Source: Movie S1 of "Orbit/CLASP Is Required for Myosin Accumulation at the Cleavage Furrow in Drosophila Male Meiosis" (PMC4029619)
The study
The authors film living Drosophila primary spermatocytes, with and without drugs, RNAi or mutation, to study how components of the contractile ring assemble in meiotic cytokinesis and how this relates to microtubules.

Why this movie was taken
It is part of the basic description of division, and goes with Fig. 1A. No drug, RNAi or mutation is stated for it. The spermatocytes express GFP-tubulin (green, microtubules) and mRFP-actin (red, actin) and are going through meiosis I. Adult testes were spread under mineral oil and imaged on a fluorescence microscope with a CCD camera. The two channels are merged in one panel with black side bars; several cells are in view, and none is marked as the one in the figure. The methods give one image pair every 30 s; no clock or scale bar is visible in the frames supplied, and the total real duration is not stated.

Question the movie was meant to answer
Where are microtubules and actin during meiosis I, and how do their distributions change in time and place relative to each other?

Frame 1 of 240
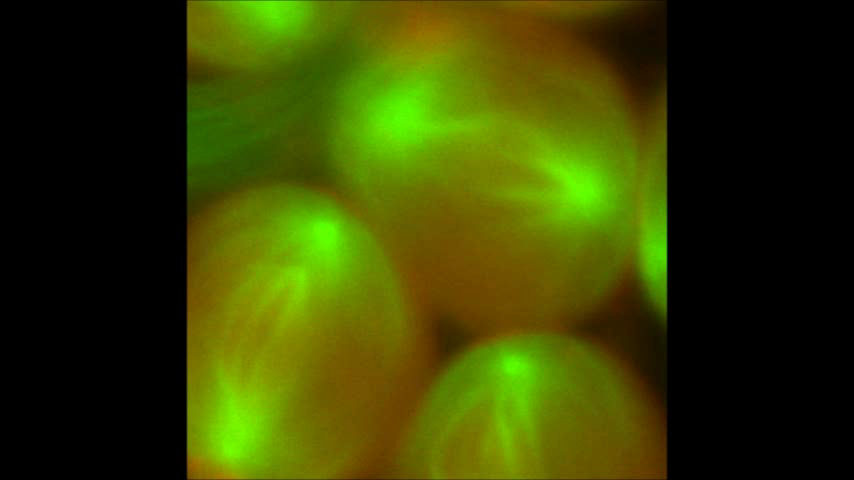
These are primary spermatocytes in meiosis I, unusually large cells whose spindles and division machinery are easy to film. In such cells, two centrosomes at opposite poles organise a spindle that segregates homologous chromosomes, while astral microtubules reach the cortex. After anaphase onset, in animal cells generally, peripheral and central spindle microtubules help deliver signals that activate Rho at the equator, where actin and myosin assemble a contractile ring. In fly spermatocytes the ring closes incompletely, so sister cells stay joined by ring canals. By following GFP-tubulin and mRFP-actin together, the experiment asks when and where actin concentrates relative to the microtubules.

At this moment the cells have built bipolar spindles but have not begun to cleave. In the two most complete cells, tubulin is concentrated at two well-separated poles, with fibre bundles running inward and fainter microtubules curving along the cell periphery. A third cell shows one focused pole near its cortex, with its fibres leading out of view. Most mRFP-actin is diffuse, densest in the spindle region of the lower-left cell, and thin actin lines mark several borders where cells touch. No equatorial band is present and no cell outline is indented. This fits a stage between prometaphase and early anaphase; without a chromosome marker I cannot be more exact.

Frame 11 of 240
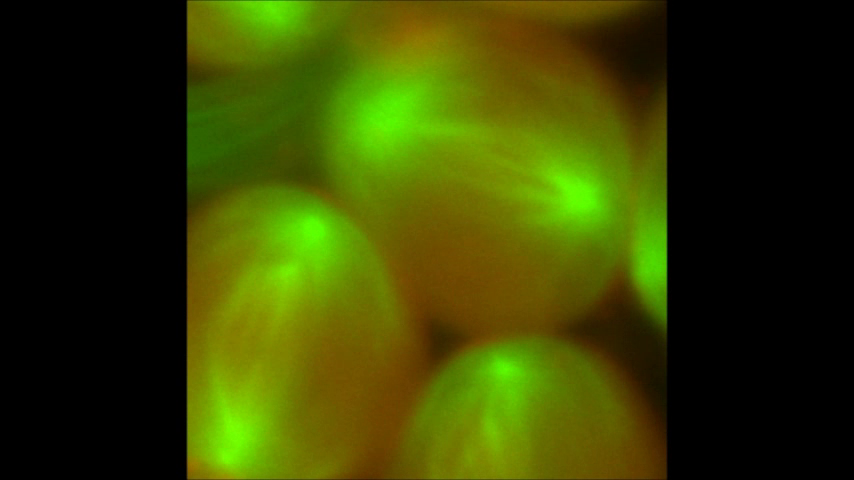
The spindles stay bipolar and lengthen slightly while the cortex shows no sign of cleavage. In the upper complete cell, the forked bundles at one pole give way to straighter, more closely spaced fibres that reach further toward the opposite pole. In its neighbour, the sharp V of bundles beside the inner pole fades to a short focus with fainter fibres leading from it. The upper cell's poles move about 5% further apart.

Microtubule turnover, sliding and shortening of kinetochore fibres could together produce this, but a tilting spindle or focus shift could also make bundles disappear. The film holds each recorded image for four or five frames, so only two new images are seen here, too few to tell. The chromosomes are unlabelled, so the stage stays open. Microtubules still curve along the periphery, while actin forms no equatorial band or furrow, only the thin lines at cell borders. Thus no actin detectably concentrates at the equator.

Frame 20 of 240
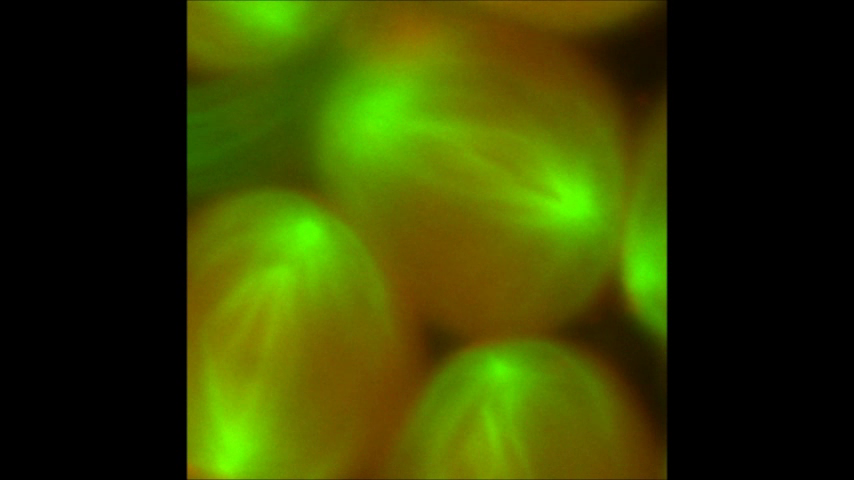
The spindles keep their bipolar form and show no clear step into a later stage. Forked bundles reappear at the inner pole of the lower-left cell and at one pole of the upper cell, and the third cell now resolves into several diverging fibres. Bundles that fade and return within a few recorded images were probably blurred rather than disassembled and rebuilt, although fast turnover cannot be excluded.

The bundles diverge from the poles around tubulin-poor space, as expected if some are kinetochore fibres running to unlabelled bivalents, so metaphase or late prometaphase is at least as likely as anaphase. The upper cell's poles separate by another 3–4%, and a spindle tilting into the plane of view could give the same result, so anaphase elongation is not established. Astral microtubules still follow the cortex, but actin shows no equatorial enrichment or furrow. Peripheral microtubules alone have therefore not yet produced a detectable actin band.

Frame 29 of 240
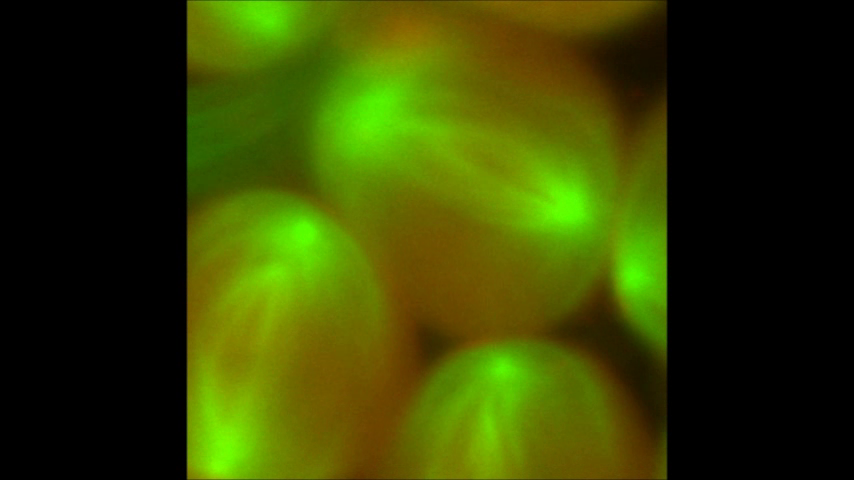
The spindles hold their bipolar form, with no clear anaphase transition. The forked bundles of the upper and lower-left cells soften, and the third cell's splayed fibres merge into a narrower bundle, while the pole of the cell on the far side of the upper cell sharpens. Fine fibre detail falls in three separate cells while another cell comes into focus, and all shift sideways together, so a changed focal plane explains this better than fibre loss.

Pole separation rises by about 2% at most, within measuring error. The bundles still arch around tubulin-poor space in both complete cells, and no dense central spindle has formed between their poles. That fits a spindle held near constant length, probably by balanced microtubule turnover and sliding, while bivalents are still attaching or aligned; unlabelled chromosomes leave this unproven.

Peripheral microtubules persist. Actin lines the contacts between cells near their poles, but the equatorial cortex has no band or furrow, so the cells show no visible start of ring assembly.

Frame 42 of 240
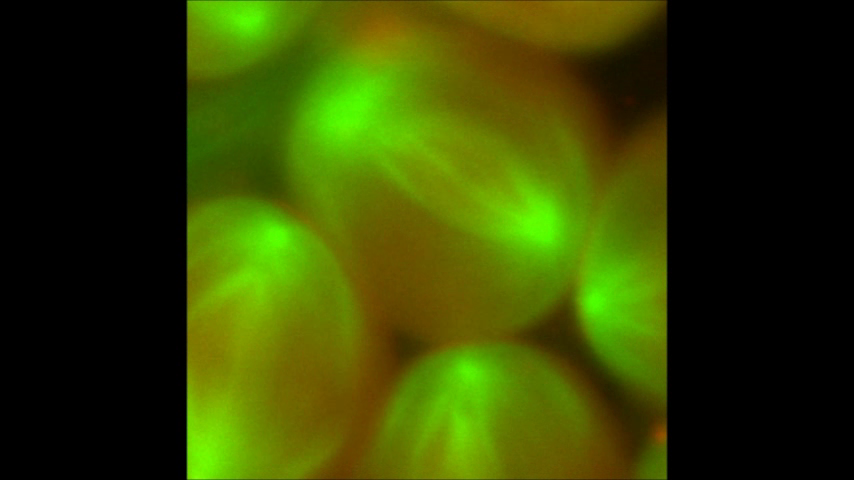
The upper cell's spindle turns slightly without clearly elongating. Its axis tilts by roughly 5–6 degrees, while pole separation rises only about 2%. The right-hand neighbour's pole shifts in the same direction as the upper cell's nearer pole, by more than the shared drift. Packed cells rolling or settling together could explain this as well as astral microtubules pulling on the cortex.

The upper cell's bundles now fork clearly from the lower pole and bow around a tubulin-poor centre, consistent with kinetochore fibres flanking unlabelled bivalents. The right-hand neighbour reveals a fan of microtubules reaching inward from its cortical pole, but drift has brought more of this cell into view, so new growth is unproven.

The spindles therefore still look pre-anaphase or at most barely into it, with no compact midzone. mRFP-actin is not uniform: it fills the upper cell's spindle region about 15% more brightly than the layer just outside it. In fly spermatocytes parafusorial membranes wrap the spindle and mitochondria line up outside them [PMC8870657], and this crowded layer probably excludes diffuse actin. Thin actin lines also mark cell borders near the poles, but no cell has an equatorial band or furrow.

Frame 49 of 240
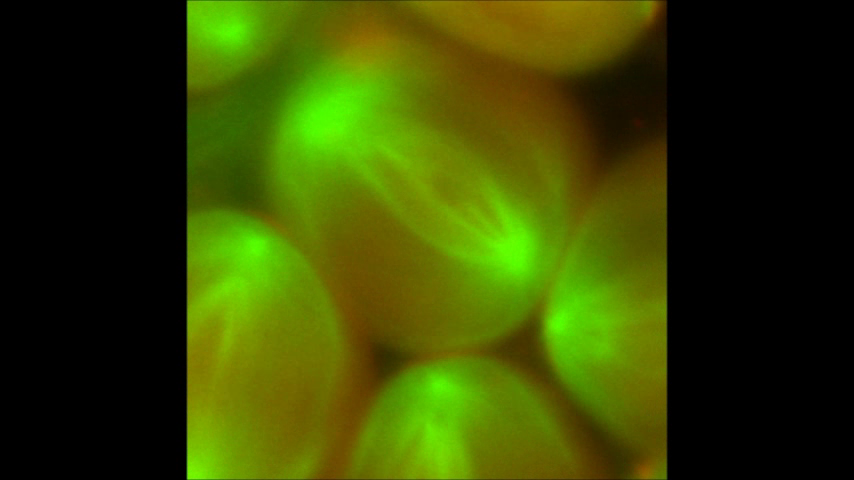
The upper cell's spindle now shows the architecture expected before homologues separate. Its lower pole sends out several discrete bundles: shorter ones stop beside a tubulin-poor patch near mid-spindle, while a longer one bows along the spindle's edge toward the other pole. The shorter bundles are probably kinetochore fibres gripping the few large bivalents of a fly spermatocyte, though the chromosomes are unlabelled. Fine fibres sharpen in all three cells as the whole field makes a large shared shift, so focus probably revealed these bundles rather than new assembly.

The spindle tilts another 4 degrees or so in the same direction, while its poles separate by about 2–5%. The lower pole again moves beyond the common drift, alongside the right-hand neighbour, so cells shifting together remain as likely as astral pulling on the cortex.

The bundle layout strengthens the pre-anaphase reading. Actin stays diffuse, densest within the spindle, apart from thin rims at cell borders, and no cell shows an equatorial band or furrow.

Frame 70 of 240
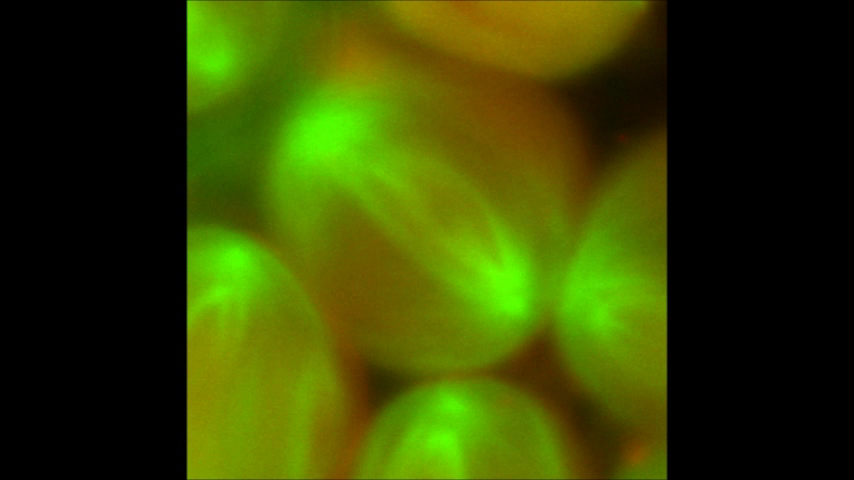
The lower-left cell begins to show a second set of microtubules, while the upper cell gives no clear sign of anaphase. In the lower-left cell the long inner fibres give way to a short tuft at the remaining visible pole, and parallel bundles appear near its lateral cortex around mid-cell, without reaching that pole. Such detached bundles would fit peripheral or central spindle microtubules of anaphase, although drift has carried its other pole out of view and may have exposed them.

In the upper cell, the discrete bundles from the lower pole thicken and merge into a short V, while the bowed bundle along the spindle's edge straightens. Its poles move only about 2–6% further apart, no faster than before, and the axis tilts another 5–6 degrees. Shortening kinetochore fibres could contribute, but the cell also loses focus.

In the right-hand neighbour the cortical focus fades while a second, deeper one with radiating fibres persists. The lower cell likewise has two foci, probably an aster near the cortex and a separate convergence of spindle fibres, so the right-hand cell's cortical spot need not have been its whole pole.

Neither cell shows an equatorial actin band or furrow.

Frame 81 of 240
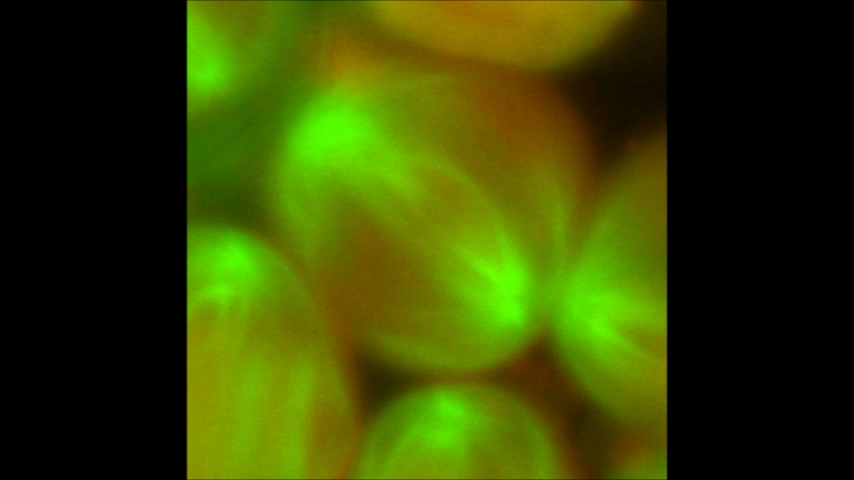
The lower-left cell is building a broad array of parallel bundles while the upper cell's spindle holds its length. Two or more straight bundles now run along the lower-left cell's axis and stop short of its visible pole. This is how peripheral and central spindle microtubules look in anaphase, so this cell is probably ahead of the upper one.

The upper cell's pole separation changes by no more than about 2%, with a tilt of about 2 degrees. A long bundle sharpens inside the lower pole's V and then blurs again, so the V's shape depends at least partly on focus and does not prove shortening kinetochore fibres.

Microtubules along the upper cell's flank facing the right-hand neighbour become clearer by degrees, and others show at its opposite edge. This could be growth of astral microtubules, which in many cells extend toward the cortex in anaphase, but a cell rolling under the lens would also expose them. In the right-hand neighbour, bundles from the pole now splay around a tubulin-poor wedge, probably occupied by unlabelled chromosomes.

No cell shows an equatorial actin band or furrow, even where peripheral microtubules are plainer.

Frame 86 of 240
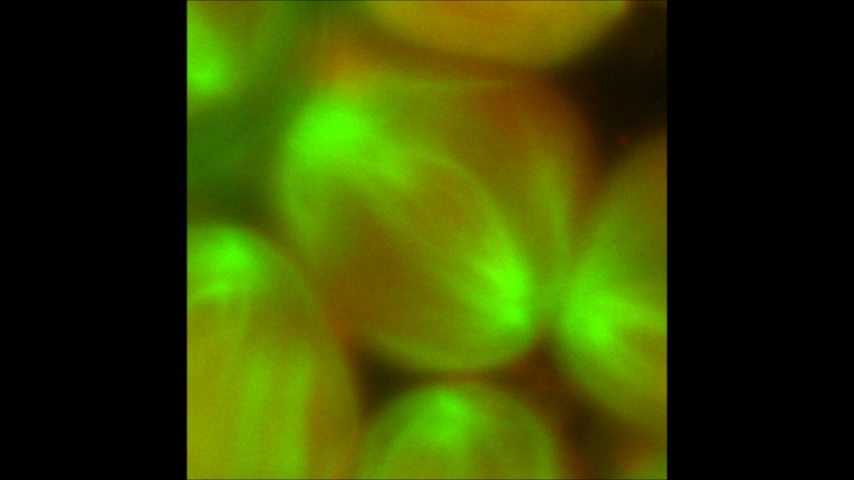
The upper cell's peripheral microtubules now reach further around its cortex. A thin bundle near the spindle's upper pole extends along the cell edge toward the broad side of the equator, while fibres on the flank near the lower pole broaden toward the same region. Astral microtubules growing or being bundled along the cortex could produce this; in fly spermatocytes peripheral astral fibres contact the cortex in anaphase, bundle and help specify the furrow site [PMC8870657]. However, the lower pole's inner bundle blurs and the right-hand neighbour's splayed fibres merge into a compact focus, so rolling or refocusing may contribute, and only one new image is shown here.

The upper cell's poles separate by about 1%, with no compact midzone, leaving anaphase unproven. The lower-left cell keeps its parallel bundles, which brighten while still ending short of the pole. At the upper cell's broad side, actin is only the ordinary cytoplasmic haze outside the dimmer layer around the spindle; it forms no narrow band, and no furrow appears.

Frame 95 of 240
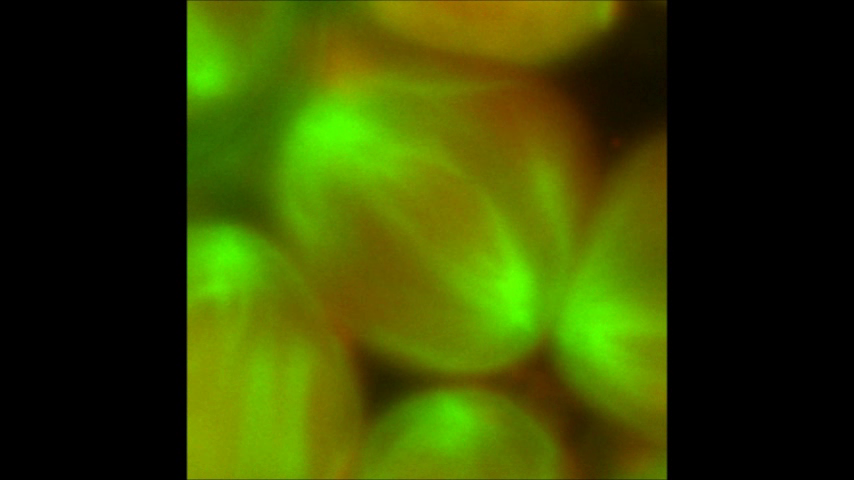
The upper cell's peripheral microtubules are becoming more distinct bundles that point from both poles toward the broad side of its equator. The flank bundle from the lower pole sharpens, and the one near the upper pole resolves into fine, slightly crossing strands. Microtubule growth or bundling along the cortex would explain this, as would a small roll or refocus. In fly spermatocytes such peripheral fibres help set the furrow site, so this may be preparation for cleavage.

Inside the spindle, fibres from the upper pole extend further along its edge toward the lower pole, making a straighter link. The poles separate by only about 2–3%, near measuring error, and no compact midzone appears, so anaphase stays possible but unproven. The lower-left cell's parallel bundles strengthen again, so it still seems further on.

The thin actin line that ran along the lower-left cell's polar border has now nearly faded. Polar cortex losing actin as anaphase proceeds would do this, but so would focus or a changing cell contact. Everything here changes in one new recorded image. Actin is still a diffuse haze at the upper cell's broad side, without a narrow band or furrow.

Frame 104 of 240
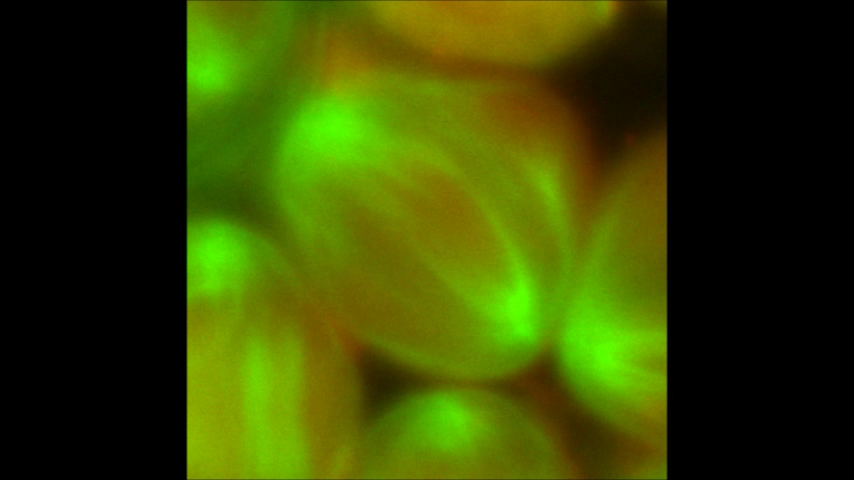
The upper cell's spindle probably lengthens now, giving the best support so far for early anaphase. Its poles separate by roughly 5–8%, mainly as the lower pole moves outward and the cell margin beyond it bulges slightly. Antiparallel microtubule sliding or astral pulling could drive this, but the right-hand neighbour's pole shifts the same way, so cell movement may contribute. Unlabelled chromosomes leave the stage unproven.

Within this spindle, the edge fibres sharpen into an almost continuous arc between the poles. With a fainter strand on the other side, they enclose a tubulin-poor space, probably occupied by chromosomes or membranes around the spindle. Outside this arc, the flank bundle narrows and still points toward the broad side of the equator, as a peripheral bundle approaching the future furrow site would.

The right-hand neighbour's splayed fibres reappear, so their earlier merging was probably blur. Actin remains diffuse at the broad side, without an equatorial band or furrow, so peripheral bundling precedes any detectable ring.

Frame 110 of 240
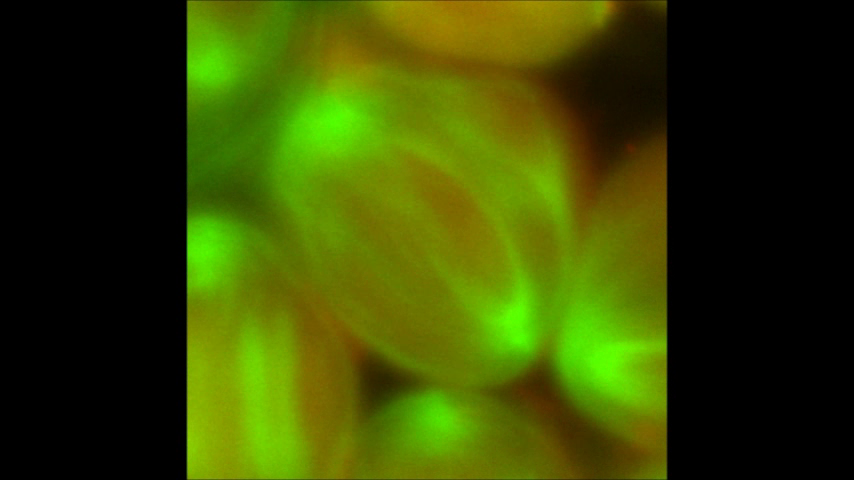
The upper cell's peripheral microtubules from its two poles now seem to converge on the broad side of its equator. Fine strands from the upper pole slant across to meet the flank bundle rising from the lower pole, and the bundle's blunt tip becomes a longer, branched tract along the cortex. Growth or bundling of astral microtubules, perhaps by kinesin motors gathering plus ends there, could do this. The strands sharpen only late, so a focal shift may also have revealed them.

The spindle lengthens by about another 4–5%, as the lower pole and the cell margin beyond it again move outward. Two consecutive increases favour early anaphase, although the right-hand neighbour's pole drifts the same way and the chromosomes are unlabelled. The interior keeps its bowed fibres around a tubulin-poor space, without a compact midzone.

Actin remains a diffuse haze outside the converging fibres, with no band or furrow, so peripheral microtubules still appear to reach this region before detectable ring actin.

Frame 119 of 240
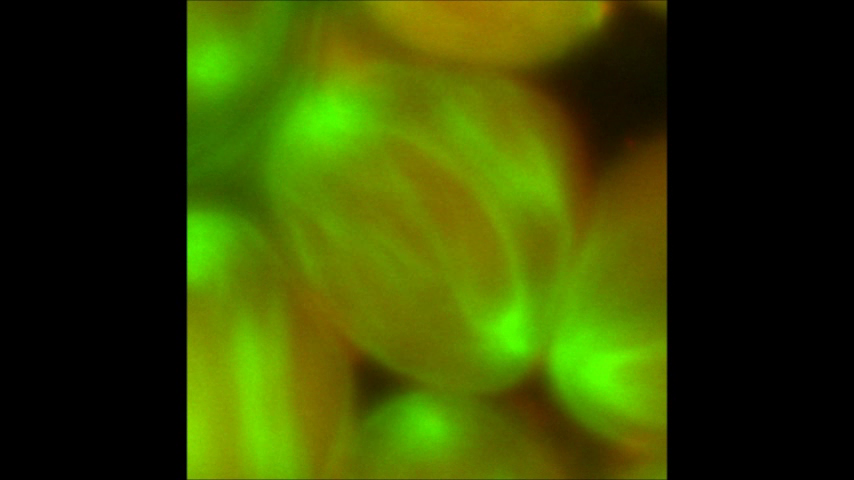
The upper cell's peripheral microtubules are gathering into a heavier array at the broad side of its equator. The slanting strands from the upper pole thicken over two recorded images and merge with the tip of the flank bundle, so the convergence persists rather than flickering with focus. Astral plus ends growing there and being bundled by kinesin motors could do this. Thin strands also emerge from the upper pole along the opposite cell edge, pointing toward the other side of the equator, as expected if bundles are forming around the cell. The lower-left cell already holds a dense, straight double bundle at mid-cell.

The upper cell's poles separate by roughly another 3–4%. This third successive increase strengthens the case for anaphase, though neighbouring poles still shift too. The interior lacks a compact midzone, so peripheral fibres appear to organise first.

Diffuse actin and bundled tubulin now occupy complementary bands: mRFP-actin is dimmest where the broad-side bundle is densest and brightest in the spindle interior. The bundles probably run through the organelle-rich layer that excludes actin. The broad-side margin has no actin band or furrow. A blurred actin patch lies on the border shared with the lower-left cell, near the upper cell's mid-spindle, but either cell could own it.

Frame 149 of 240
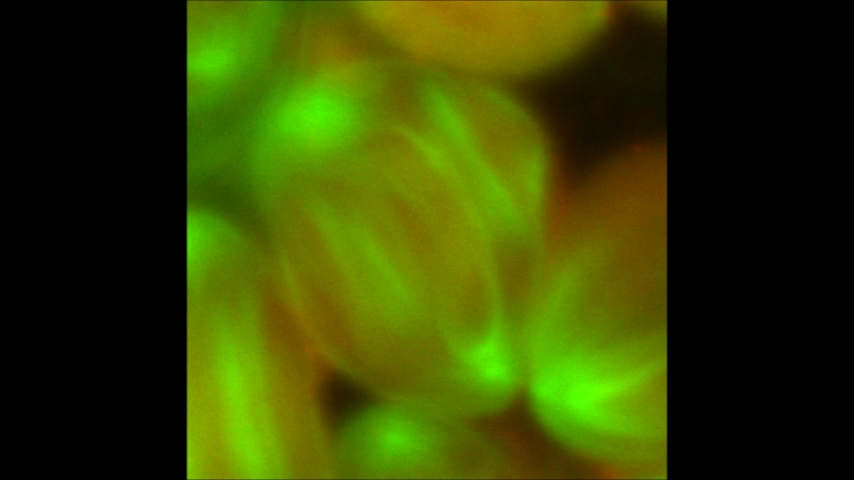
The upper cell is probably moving through anaphase, as its spindle lengthens by a further 8–12% and turns about 5 degrees. The increase is gradual and mostly from the lower pole moving outward. Antiparallel sliding would explain it, though neighbouring poles shift too and chromosomes remain unlabelled.

Its equatorial microtubules are bundling at the same time. The array at the broad side resolves into a straight, dense bundle plus a separate strip against the cortex, both lying roughly along the spindle axis. Across the cell, faint fibres thicken by degrees into a broad bundle spanning the middle without clearly reaching either pole. This could be an early central spindle, or peripheral microtubules seen face-on, and some focus change is possible.

The mRFP-actin patch on the border with the lower-left cell sharpens into a thin line beside the upper cell's cortical microtubule strand, near mid-spindle. It could be early equatorial actin of the upper cell, but contact borders carried actin lines before anaphase and the lower-left cell may own part of it. That neighbour keeps its dense mid-cell bundles, and its free margin facing the gap is still unindented. The upper cell's free broad side shows no definite actin band or furrow.

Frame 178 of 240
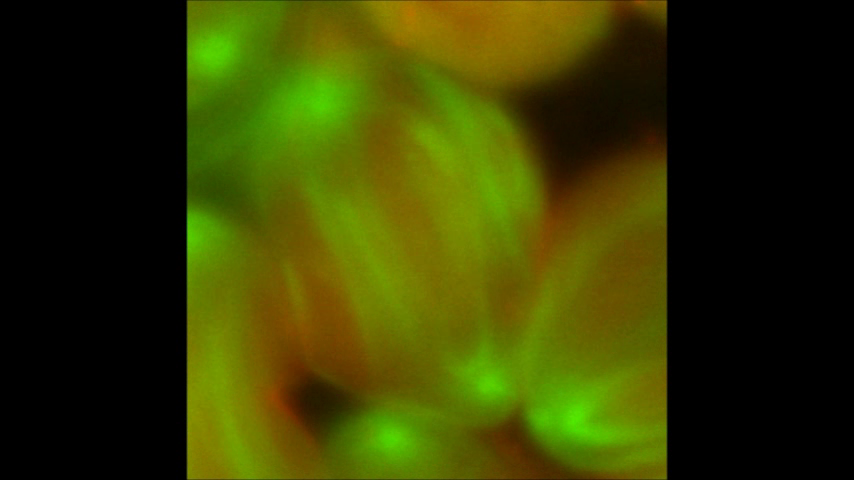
The lower-left cell starts to cleave while the upper cell is most likely in anaphase B. The lower-left cell's margin beside the intercellular gap folds inward to an angle lined by mRFP-actin, alongside the dense mid-cell bundles it assembled earlier, which curve with it. Actin at the tip rises from about cytoplasmic level to some 15% above it. This free, indenting margin fits one side of a contractile ring better than a contact rim.

The upper cell's poles separate by a further 6–8%, gradually and in opposite directions, which is harder to explain by neighbours pushing one pole. Antiparallel sliding probably drives this. The interior bundle extends along the spindle axis into longer strands separate from the polar foci, supporting an early central spindle, though peripheral fibres seen face-on remain possible. At the broad side, bundles spread into several strands nearer the cortex; across the cell, a short strip persists at the other side of the equator. Polar tubulin dims in several cells, so bleaching or defocus may add to any astral disassembly.

Actin also begins to line the upper cell's broad margin outside these bundles, flickering at first and elongated by the end. No neighbour touches here, so it is a better candidate for ring actin than the streak on the shared border. The upper cell has no furrow yet.

